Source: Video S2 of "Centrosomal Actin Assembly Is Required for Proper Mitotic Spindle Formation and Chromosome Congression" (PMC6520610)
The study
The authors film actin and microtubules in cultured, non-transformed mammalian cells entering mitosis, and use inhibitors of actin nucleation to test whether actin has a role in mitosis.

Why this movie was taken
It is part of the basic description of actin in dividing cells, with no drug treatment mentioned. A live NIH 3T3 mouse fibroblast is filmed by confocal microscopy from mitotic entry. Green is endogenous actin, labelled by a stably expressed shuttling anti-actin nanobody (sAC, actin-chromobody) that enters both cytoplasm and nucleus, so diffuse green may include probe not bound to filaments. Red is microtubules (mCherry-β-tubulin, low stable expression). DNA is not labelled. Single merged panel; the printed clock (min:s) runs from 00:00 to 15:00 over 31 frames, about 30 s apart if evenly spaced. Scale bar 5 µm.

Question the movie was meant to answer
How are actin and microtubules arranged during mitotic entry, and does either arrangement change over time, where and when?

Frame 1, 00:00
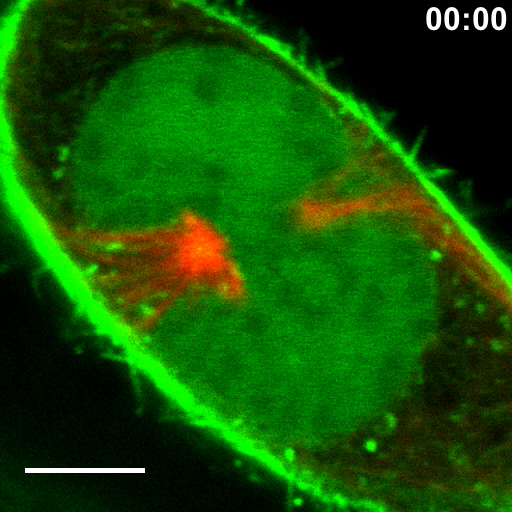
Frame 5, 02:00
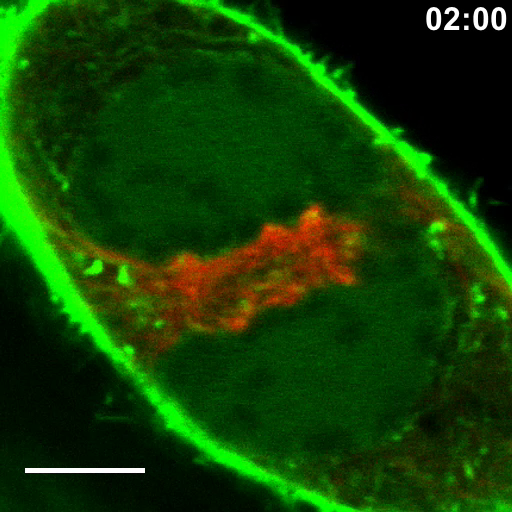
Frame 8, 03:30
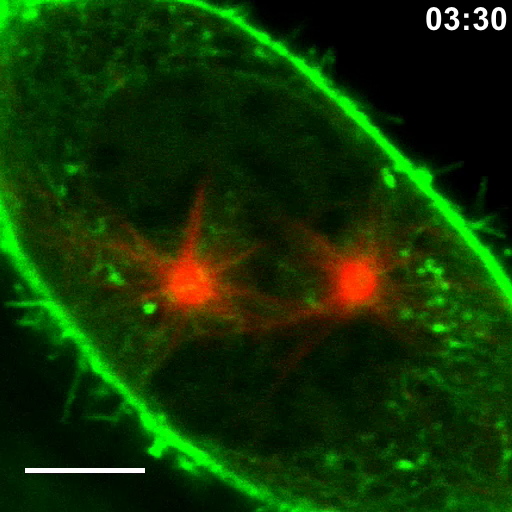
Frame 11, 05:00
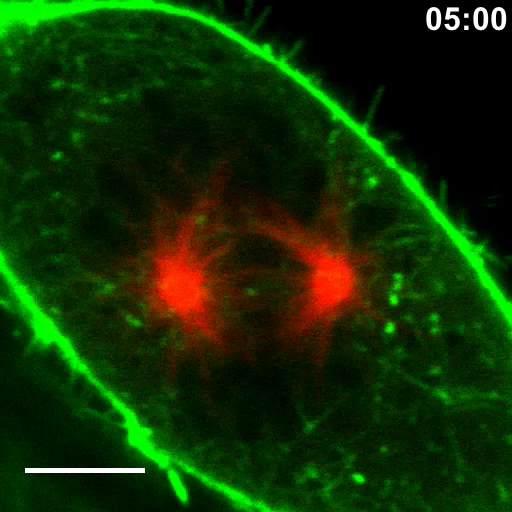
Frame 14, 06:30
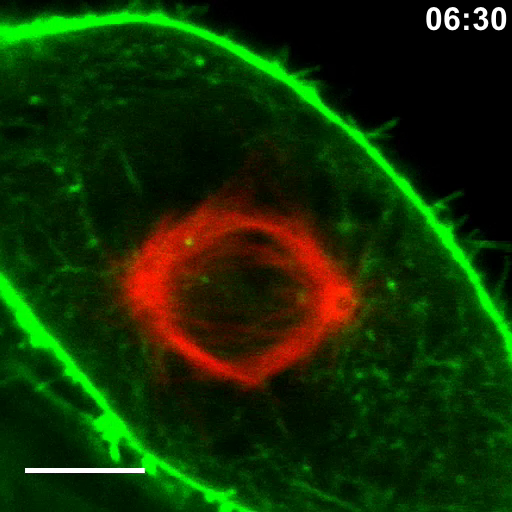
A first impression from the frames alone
Actin probe leaves the nucleus gradually before tubulin enters, then drops below the cytoplasmic level. Seen: nuclear actin-chromobody dims in every frame from 00:00 to 02:00 while the nucleus still excludes tubulin and keeps a sharp edge. Tubulin enters only by 02:30, and by 03:00 the former nuclear space is darker than the cytoplasm. Established: exportin-6 exports actin, and small probes can leak before full envelope breakdown. Inference: the nucleus may actively clear actin in prophase, or the envelope may open in size-selective steps. The overshoot below the cytoplasm is not explained by free mixing and suggests that filaments outside hold the probe or that chromatin excludes it.

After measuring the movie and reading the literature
Actin probe leaves nucleus before tubulin gets in
In all four filmed mouse cells that could be tested, a small actin-binding probe began draining from the nucleus before labelled tubulin was detected inside, and the former nucleus then became dimmer in the probe than typical cytoplasm.

When a cell enters mitosis its nuclear envelope stops being a barrier. The first reader saw the actin probe leave before tubulin came in, then drop below the cytoplasm. Both are in the pixels; the cause is not tested by these films, which hold no inert tracer, pore marker, export block or bleaching control.

In the main movie nuclear green falls in every frame, from 121-138 to 61-65 by 02:00, while nuclear tubulin stays at its floor and appears at 02:30. At 03:00 the nucleus is below mean cytoplasm but only level with its dimmest tenth; by 03:30 it is lower than that.

The order is seen in 4 of 4 testable cells: this one and one each with DMSO, CK-666 and SMIFH2. When tubulin reached 5% of cytoplasm, the fall in relative probe level was 44%, 71% and 93% complete in the three other cells. The DMSO lead is under a minute, and red black-clipping lengthens every apparent lead. Bleaching is real: cytoplasm brightens in only 1 of 4 cells, and the first three minutes of loss in the SMIFH2 cell may be bleaching alone.

The simplest reading is that pores open in steps, letting a probe of roughly 40 kDa out before a labelled tubulin dimer gets in. The sizes are estimates. Early barrier loss under an apparently intact lamina is published. Export or a stop in import remains possible.

The drop below cytoplasm is seen against median or mean cytoplasm in 4 of 4 cells, but against the dimmest cytoplasm in only 2 of 4. In the DMSO and SMIFH2 cells bright filaments outside may therefore be the whole effect. The strongest case is one CK-666 cell whose tubulin is mostly diffuse: in the DNA-free former nucleus tubulin is about 1.4 times cytoplasm while probe is 0.67, or 0.79 of the dimmest fifth. There, neither chromatin exclusion nor spindle crowding suffices. A tubulin-sized inert protein is known to concentrate in this space in worm oocytes, so retention of the probe by actin outside is the likeliest reading, but it rests on one drugged cell.

The source text, Methods and Figures 2 and 3 do not report or plot this; Figures 1 and 4 were judged by caption. Zebrafish embryos show another order, with a filament probe peaking at breakdown.

Verdict: observation confirmed; mainly a new case of known envelope permeabilisation. Active clearance is untested, and opposite sorting of tubulin and probe is a one-cell lead, to be checked with inert GFP of the same size in undrugged cells.

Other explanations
(a) Active actin or probe export, or a stop in its import, in prophase: about 20%, untested. For: the mmc9 loss exceeds the early slow rate about 4 min before tubulin is detected, and starting nucleus/cytoplasm ratios of about 3 (mmc8) and 5 (mmc9) mean retention or import that could be switched off. Against: acceleration into tubulin entry fits pore opening.
(b) Bleaching: real in part, rejected as the whole cause. In mmc9 the first ~170 s (2-5%/min) is no faster than late whole-field loss (2-6%/min) and may be bleaching only; the later 21-45%/min is not. In mmc7 nucleus and cytoplasm fall in parallel to about 120 s.
(c) Chromatin excludes the probe: not the sole cause, since DNA-free pixels are low in 2 of 2 cells with usable DNA masks (mmc7 44 versus 56 at 360 s; mmc8). Chromosome pixels are lower still (18-25 in mmc8), so some exclusion exists. Main has no DNA label.
(d) Spindle crowding: against in 1 of 1 cell without an evident spindle (mmc8).
(e) Focus change or out-of-focus cortex raising the cytoplasmic value: about 20% for the size of the deficit; single plane, cannot be tested.

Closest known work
Nearest opened: PMC8823707 (passages). DT40 cells lose barrier function early in prophase with lamin B1 at the rim; 3xGFP-NLS leaks out. Same: GFP escape before full breakdown. Left as new: the probe/tubulin order inside single mouse cells.
PMC11222656 (passages): free tubulin and a 128-kDa GFP tetramer concentrate in the nuclear volume in worm oocytes; cites fly and worm mitosis. Same as the tubulin half. Left as new: an actin probe depleted in the same space, seen in one cell.
PMC10214854 (passages): zebrafish embryos, UtrCH nuclear signal peaks at breakdown (155-kDa dextran entry) and falls after; a different order, probe and cell type.
PMC5778756 (passages): two-step microtubule disassembly around nuclear permeabilisation; the passages give no actin probe.
PMC10885181 (review passages): exportin-6 and importin-9 move actin; no prophase export in the passages.
Abstracts only: PMC3763371 (Ect2 export in prophase), PMC10355831 (stepwise pore disassembly).
Tried by recalled id for Dultz 2008, Schweizer 2015 and Lenart 2003; not in the open collection, so unread leads.

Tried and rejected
Automatic DNA-hull mask in mmc8 took in debris outside the nucleus; its nuclear values were replaced by hand-placed ellipses, and chromosome values serve only as a rough check. Single-permeability rates gave no constant ratio and cannot size the pores. Late red values in mmc7 and mmc9 include spindle microtubules and were not used for enrichment. Mass balance fails: in 3 of 4 cells cytoplasm does not brighten as the nucleus empties; bleaching, geometry and focus cannot be separated. Ellipses are fixed, so late main-movie values, after the cell moves, were not used.

